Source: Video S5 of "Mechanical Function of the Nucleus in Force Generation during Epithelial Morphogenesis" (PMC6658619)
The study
The authors film leg discs, dissected at the white pupal stage and kept in culture, to ask how epithelial cells committed to apoptosis produce mechanical force along their apico-basal axis while the leg folds.

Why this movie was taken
It is the talin RNAi condition, to be compared with a control movie. Talin links integrin receptors at basal adhesions to the actin cytoskeleton; here it is knocked down by RNAi. Red is Myosin II (sqh-TagRFPt knock-in). Green is the Hoechst-stained nucleus of one apoptotic cell; a mask made from a cytoplasmic apoptosis sensor was used after acquisition to remove all other nuclei, so neighbouring nuclei are present but not shown. Single panel, sagittal view of the epithelium; apical is probably at the top, but this is not labelled. Confocal imaging; the printed clock runs from 0 to 276 s, about 18 s per frame if evenly spaced. A scale bar is drawn but its length is not given.

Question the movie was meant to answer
When Talin is reduced, how do Myosin II and the nucleus of the dying cell behave over time, and how do they relate to each other?

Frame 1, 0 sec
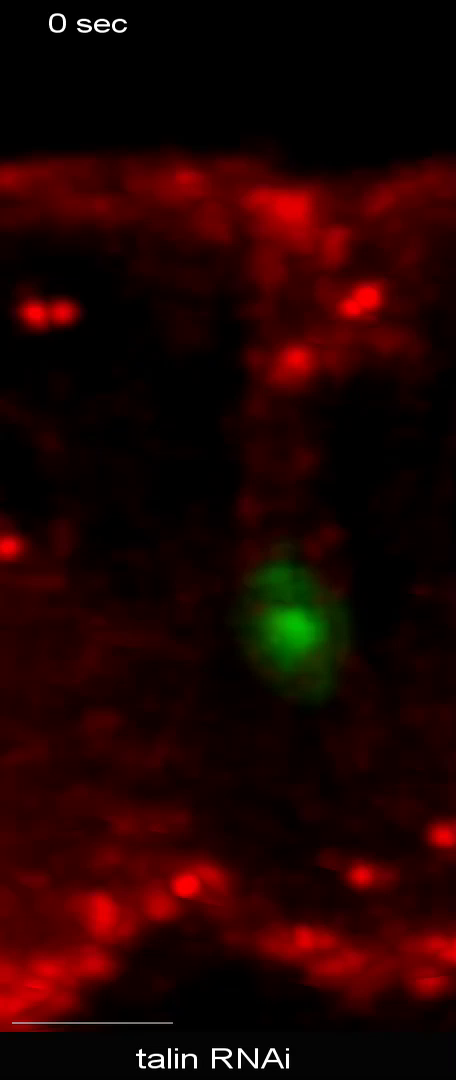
The leg disc is a single layer of tall, tightly packed epithelial cells. Each has a contractile actomyosin cortex at its apical end and, at its basal end, integrin adhesions that Talin couples to actin. In earlier work on this tissue, dying cells did more than drop out: before fragmenting, they built an apico-basal actomyosin cable that pulled on the epithelium and helped it fold [PMC10372408]. Such a pull needs resistance from below, and the nucleus, held through actin to the basal side, is a candidate anchor. Knocking down Talin tests whether that hold depends on basal adhesion.

At time zero the dying cell already has Myosin II along its axis: a faint, patchy column runs from a strong apical accumulation down to the top of the nucleus. The apical surface dips slightly here, by about 2% of the epithelial height, which may mean it is already under tension, though one frame cannot show force. The nucleus is still a single ovoid body, somewhat basal of mid-height, with one dense Hoechst focus. This could be early condensation, but living Drosophila nuclei also gather their satellite DNA into a chromocenter [PMC5957525], so it does not by itself mark apoptosis. Little Myosin II lies between the nucleus and the Myosin-rich basal side, but actin is unlabelled, so any tether there would be invisible. The key question is whether this nucleus stays put as Myosin II changes above it.

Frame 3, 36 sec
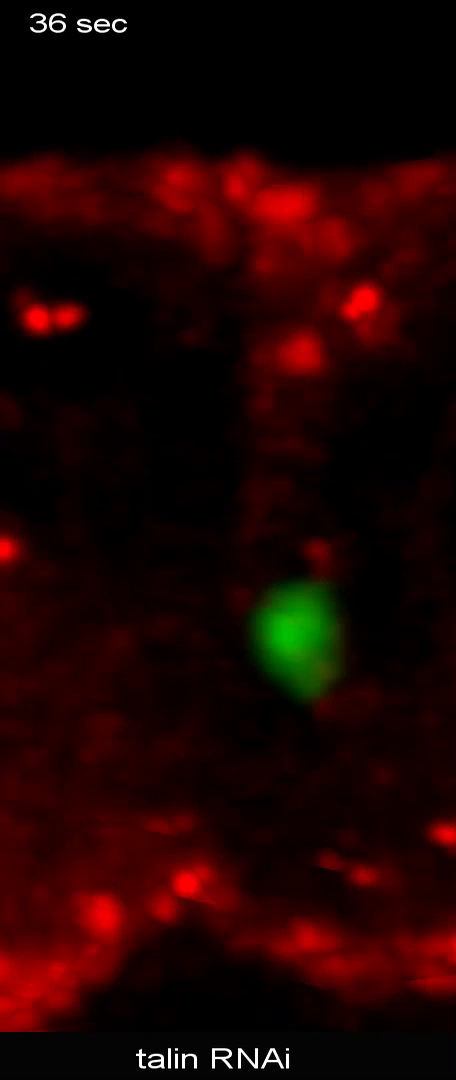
The dying cell's nucleus becomes more compact but does not yet travel. Its apical edge draws back by about a fifth of its length while its basal tip stays at almost the same height, so the ovoid shortens to a flat-topped body tapering basally. All of this falls in one step, because the 18 s image repeats the one at time zero. Hoechst now fills the nucleus more evenly and brightly, and the single dense focus no longer stands out. Chromatin condensation could explain the smaller outline, but condensation alone would keep the total Hoechst constant, whereas it rises by about a fifth. More dye entering, or the nucleus turning or shifting relative to the focal plane or mask, must therefore contribute.

Myosin II remains patchy. The apical accumulation is rearranged into several clumps, as expected from a cortex that constantly remodels, while the column below stays faint, with a small punctum just above the nucleus. No continuous cable has formed and the apical dip has not deepened. So far there is no sign of effective apical pulling or of a nucleus sliding apically, and its anchorage remains untested.

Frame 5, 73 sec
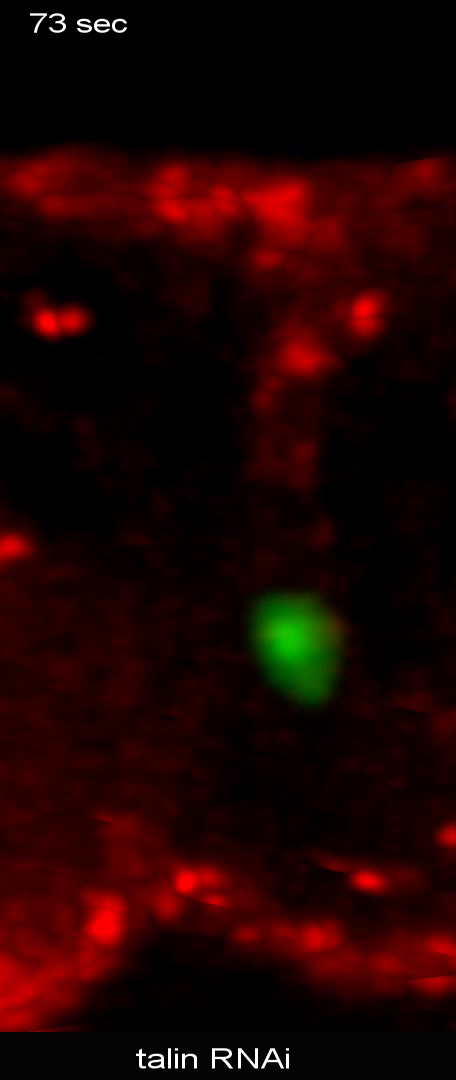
The dying cell's apical surface relaxes outward while its Myosin II is reorganised and its nucleus stays in place. The apical Myosin II gathers into a compact wedge, yet the surface over it rises until more than half of the dip present at 36 s has gone, while the flanking surface holds level. The cortical change therefore brings no inward pull; if anything the apical end is less loaded than at the start.

Between the apical cortex and mid-height, the column becomes a little more distinct, with a persistent clump near the top and a patchy, broader band below it. Closer to the nucleus it thins, and the punctum that sat just above the nucleus fades by 73 s. The column's total Myosin II hardly changes, so this looks more like redistribution toward the apical half than recruitment, although a thin structure could also have left the focal plane.

The nucleus keeps its tapered shape and shifts basally only slightly, about as much as nearby Myosin spots, so this is not clear migration. A stationary nucleus does not yet show that it is anchored: with no continuous Myosin II linking it to the apex, it may simply not be under load.

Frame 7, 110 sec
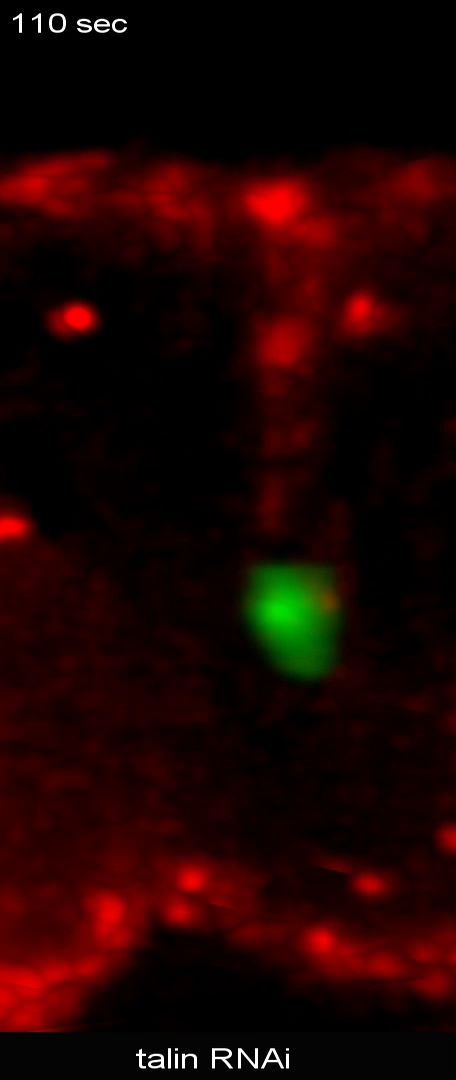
The dying cell now builds a somewhat more continuous Myosin II column, and its nucleus makes its first clear move toward the apical side. By 110 s the column runs from a compact apical focus through the subapical clump almost to the nucleus, filling stretches that were thin or empty at 73 s, although a dim gap remains just above the nucleus. The total Myosin II in the column is unchanged, so existing motor is probably being rearranged. The nucleus holds its position until 92 s, then rises by about a quarter of its length within one frame interval. Its apical and basal ends rise together and its tapered shape persists, so this is displacement rather than the shrinkage seen earlier. A Myosin II spot against its flank rises with it, by about half as much.

The apical surface does not visibly sink, and basal Myosin II stays in place. If the column is contracting, the nucleus is yielding rather than the apex, as a weakened basal hold would allow. Apical movement alone does not show this, because in the study's control movie the dying cell's nucleus also rises as its cable shortens. A further caution is that a Myosin II spot in neighbouring tissue at similar height rises by about half as much, so local tissue movement may contribute.

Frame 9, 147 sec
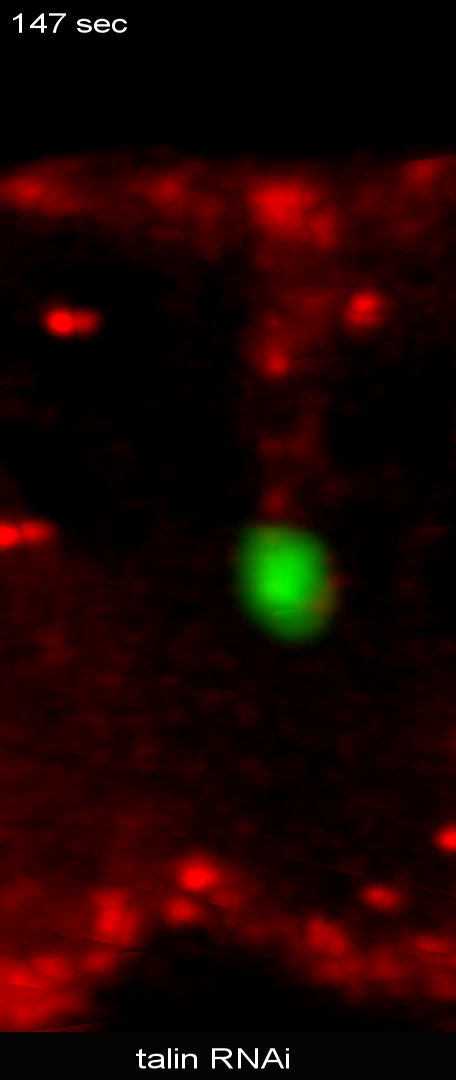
The dying cell's nucleus keeps travelling apically, so the earlier displacement was not a brief jitter. It rises by about another third of its length, and not as a rigid body: by 128 s mainly its basal end retracts, then by 147 s its apical end advances and the flat-topped, tapered body rounds into an ovoid. Neighbouring Myosin II spots at this height hold level or drift slightly basally, so local tissue movement is an unlikely cause. The Myosin II spot on the nucleus's flank rises only about half as far, so the nucleus is also sliding past material beside it.

The Myosin II column becomes no brighter, but the gap above the nucleus closes, mostly because the nucleus moves up to it, and a small clump now abuts the nuclear top. Meanwhile the subapical clump narrows and its focus shifts basally, as tension between clump and nucleus could produce, although remodelling could too. The apical surface still does not sink. The nuclear end of the cell is therefore the one that moves. Apical traction on a weakly held nucleus would explain this, but pushing by neighbouring cells remains possible, and nothing here reports how strongly Talin loss has loosened the basal hold.

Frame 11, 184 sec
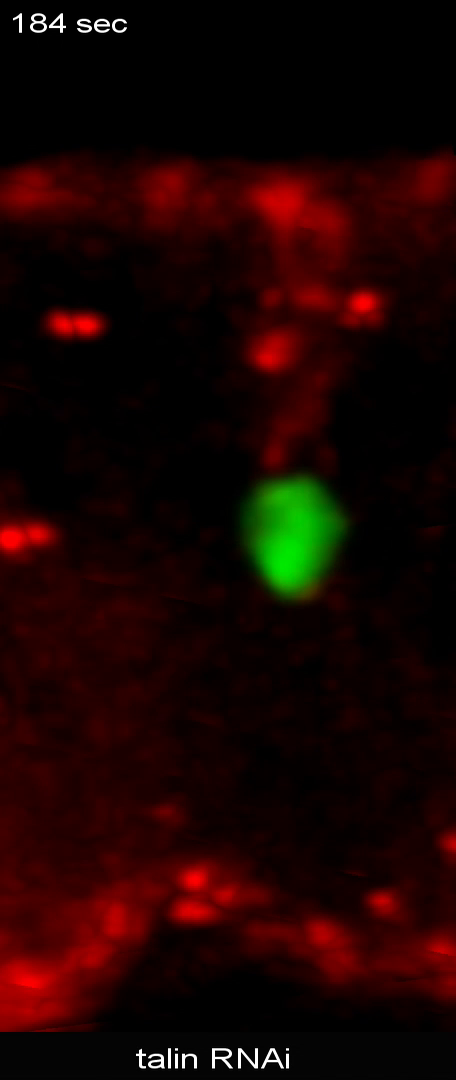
The dying cell's nucleus moves apically in a pause and a jump: it hardly advances until 165 s, then rises by more than a third of its length before 184 s. Both ends rise in the jump, while neighbouring Myosin II spots at similar height barely move, so this is again displacement within the cell rather than tissue drift. A Myosin II spot on the nucleus's flank is left near the basal edge, as if the nucleus slid past it. The visible nuclear area and total Hoechst shrink by nearly a fifth at 165 s and recover at 184 s. The slight settling of the apical end may therefore be the nucleus turning or partly leaving the focal plane, but its centre moves too far for this to explain the jump.

Before the jump, a thin Myosin II strand reaches the top of the nucleus. Afterwards the stretch between the subapical clump and nucleus is clearly shorter, a small clump still abuts the nucleus, and the subapical Myosin II has gathered into a brighter focus. This fits contraction hauling in the nucleus, though Myosin II could simply be compacted ahead of a nucleus pushed from behind.

The nucleus becomes broader apically and tapers basally, with Hoechst now brightest toward its basal end, perhaps reflecting deformation or rotation. The apical surface still does not sink, so the nuclear end continues to yield.

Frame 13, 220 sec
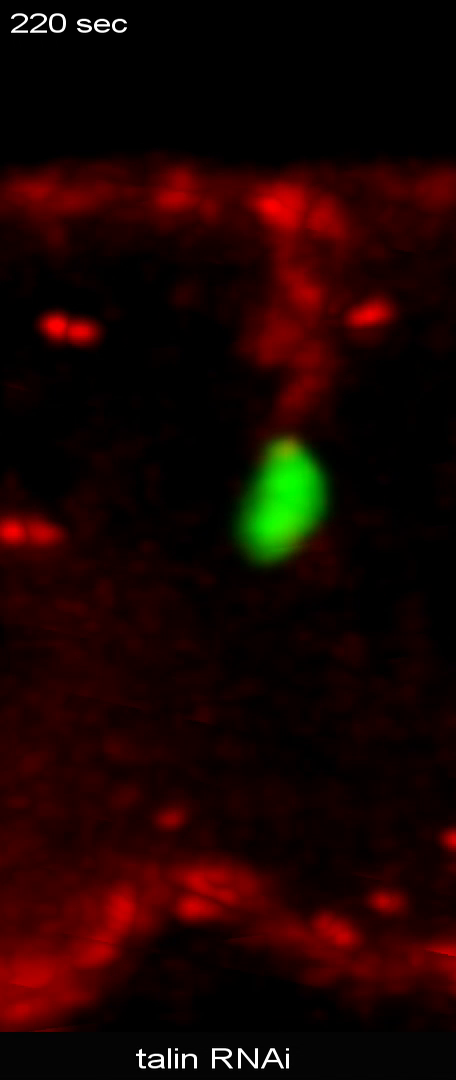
The dying cell's nucleus makes another pause-and-jump step apically, with Myosin II in close contact at its leading tip. By 202 s its centre has not advanced and its apical end has settled slightly, while the broad apical face has narrowed to a point. By 220 s the nucleus has risen, its tip by nearly half a nuclear length and its basal end by about half as much, so it looks stretched into an oblique ovoid. Nearby Myosin II spots move much less and in differing directions, so the tissue is not carrying it.

The bright subapical clump spreads into a more even Myosin II column, which now runs from the apical focus almost to the nucleus, with a distinct Myosin II spot overlapping the nuclear tip. A leading, drawn-out tip is what traction through this column could produce. The shape is weak evidence, however: the visible nuclear area and total Hoechst fall by about a quarter to 30% at 202 s and return by 220 s, so much of the narrowing and stretching may come from the nucleus turning or leaving and re-entering the focal plane. The net rise, about a third of a nuclear length since 184 s with both ends moving, is more secure. The apical surface still shows no local inward pull, so the nuclear end is again the one that moves.

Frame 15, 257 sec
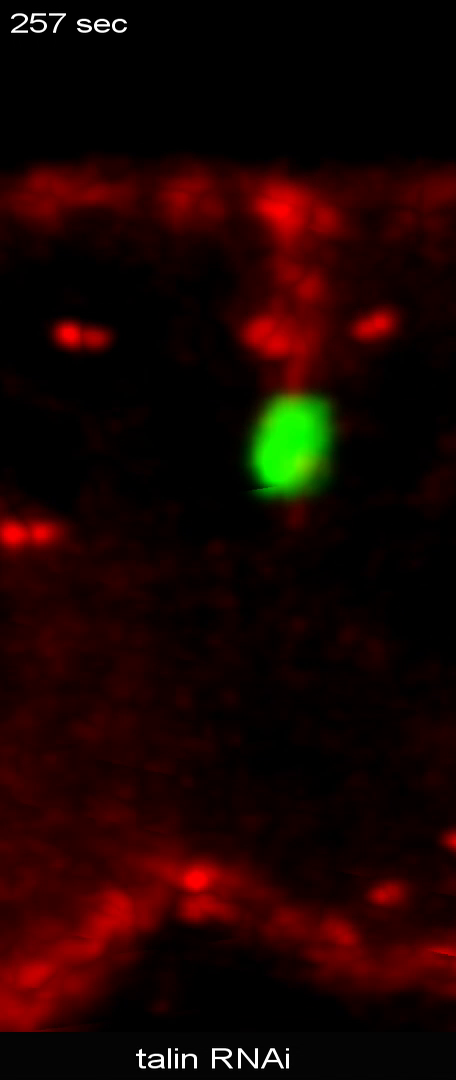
The dying cell's nucleus continues apically, this time without the pause seen in the last two intervals. Both ends rise by roughly a quarter to a third of a nuclear length by 239 s; then the basal end catches up on a slower apical end, so the nucleus shortens into a compact body. Neighbouring Myosin II spots stay level or drift slightly basally, so the tissue is not carrying it.

At 239 s the nucleus is narrow apically and broad basally, with Myosin II concentrated at its tip, as traction could produce. Myosin II also lies along the nucleus, with a patch at its basal edge. By 257 s the column above is slightly shorter and its subapical Myosin II has condensed into a bright clump, joined to the nucleus by a thin strand, as contraction could produce. The column is now continuous from apex to nucleus, with no dark gap. The basal patch meanwhile appears as one spot over the nucleus and a faint strand protruding below it. This could be Myosin II of the cell's side cortex that the nucleus slides past, a trailing link, or a contribution to pushing. If it is a tether, it does not hold the nucleus back. The apical surface remains flat, so the nuclear end still yields.

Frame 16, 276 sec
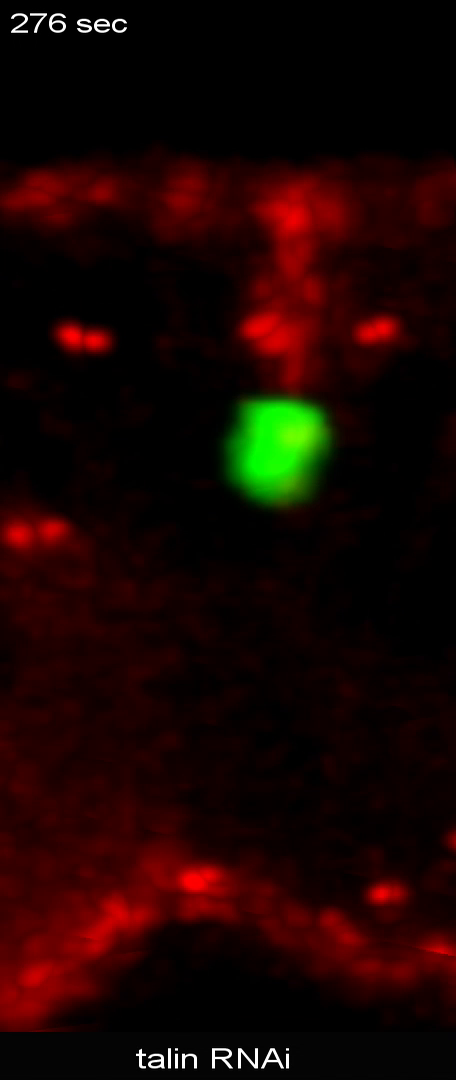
The dying cell's nucleus pauses again in this last interval, ending well apical of mid-height after starting basal of it. It settles basally by only a few percent of its length, no more than nearby Myosin II spots drift, while it widens by about a fifth and its apical face flattens. This could be relaxation after a pull, but its visible area and total Hoechst rise by a fifth too, so rotation or a focal change is at least as likely.

Myosin II does not disengage: the column fills in between the apical focus and the subapical clump, and a thin strand still reaches the nucleus. The faint strand no longer protrudes below the nucleus. Two Myosin II spots with nearly the same spacing as at 257 s now both overlie it, about a quarter of a nuclear length more apical. If they are the same spots, Myosin II beside the nucleus is still being drawn apically while the nucleus stalls, which argues against a lasting basal tether.

Over the movie, the nucleus rises as the column above it halves in length, while the apical surface ends flat, its initial dip having largely gone before the nucleus moved. This fits apical Myosin II drawing in the nucleus instead of the apex. A rising nucleus is not itself the Talin effect, since the control nucleus rises too; the missing apical pull is the better candidate. Pushing by neighbours is not excluded.

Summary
In this epithelium, a dying cell can pull on its apical surface through an apico-basal Myosin II structure, but only if something below resists. Earlier work makes the nucleus, held basally through actin, a candidate anchor.

Here the dying cell starts with a faint, patchy Myosin II column, a slight apical dip and a nucleus somewhat basal of mid-height. By 73 to 92 s most of the dip has gone, before the nucleus moves. Until 92 s the nucleus becomes compact but does not clearly travel. By 110 s it begins to move apically. It advances unevenly, with pauses before the jumps at about 184 and 220 s, a further rise to 257 s, and little net movement afterwards. It ends well apical of mid-height, having crossed about a quarter of the epithelial height in under three minutes. The Myosin II column above it roughly halves in length. Its total Myosin II does not rise, and ends slightly lower, while its mean density nearly doubles, so the column compacts rather than recruits. Neighbouring Myosin II spots move far less, and the apical surface never sinks. The nuclear end yields, as a weak basal hold would allow.

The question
The movie answers the question partly. It clearly shows how the two behave: with Talin reduced, a patchy Myosin II column shortens and condenses subapically while the nucleus rises toward it (92 to 257 s), and it becomes free of dark gaps only at 239 to 257 s. The link looks closest from 220 s, when Myosin II overlaps the nuclear tip and then a strand reaches the nucleus.

The study's control movies sharpen the reading. There the dying cell's nucleus also rises as its cable shortens, crossing about a third of the epithelial height in over eight minutes, so nuclear movement alone is not a Talin effect. In this one pair of cells the nucleus moves nearly twice as fast when Talin is reduced, even compared with the fastest few minutes of the control. In another movie from the study, without Talin knockdown, a dying cell draws the apical surface into a clear V; here, and in the second talin RNAi movie, the surface stays nearly flat. This favours a pull that displaces a poorly held nucleus instead of the apex. The movie does not prove cause: force and actin are not shown, pushing by neighbours remains possible, and single cells cannot establish a difference in speed.

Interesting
1. The nucleus pauses and jumps (110, 184 and 220 s). Visible nuclear area and total Hoechst fall in the pauses before the last two jumps and recover in those jumps, so focus or rotation exaggerates the pattern, though the centre still moves by about a third of a nuclear length. The control nucleus also advances unevenly. Pulsed contraction or squeezing past obstacles could explain it. Confidence is moderate for the jumps, low for the cause; faster volumetric imaging plus laser cuts above or below the nucleus would separate pulling from pushing.

2. Myosin II spots lie beside the nucleus, not only above it (110 to 276 s). They move less than the nucleus at first and are still shifting apically when it stalls at the end. They may belong to the side cortex, past which the nucleus slides, or link to it. Confidence is low because identity between frames is uncertain; a membrane marker and a nuclear envelope marker, with disruption of the LINC complex, would test this.

3. Total Hoechst in the nucleus rises about 2.5-fold over the movie, and about threefold in the control. Condensation alone would not raise the total, so dye entry, perhaps through a failing membrane, or focus contributes, and it is not specific to Talin loss. Confidence is moderate; a histone marker with a caspase reporter would separate condensation from uptake.

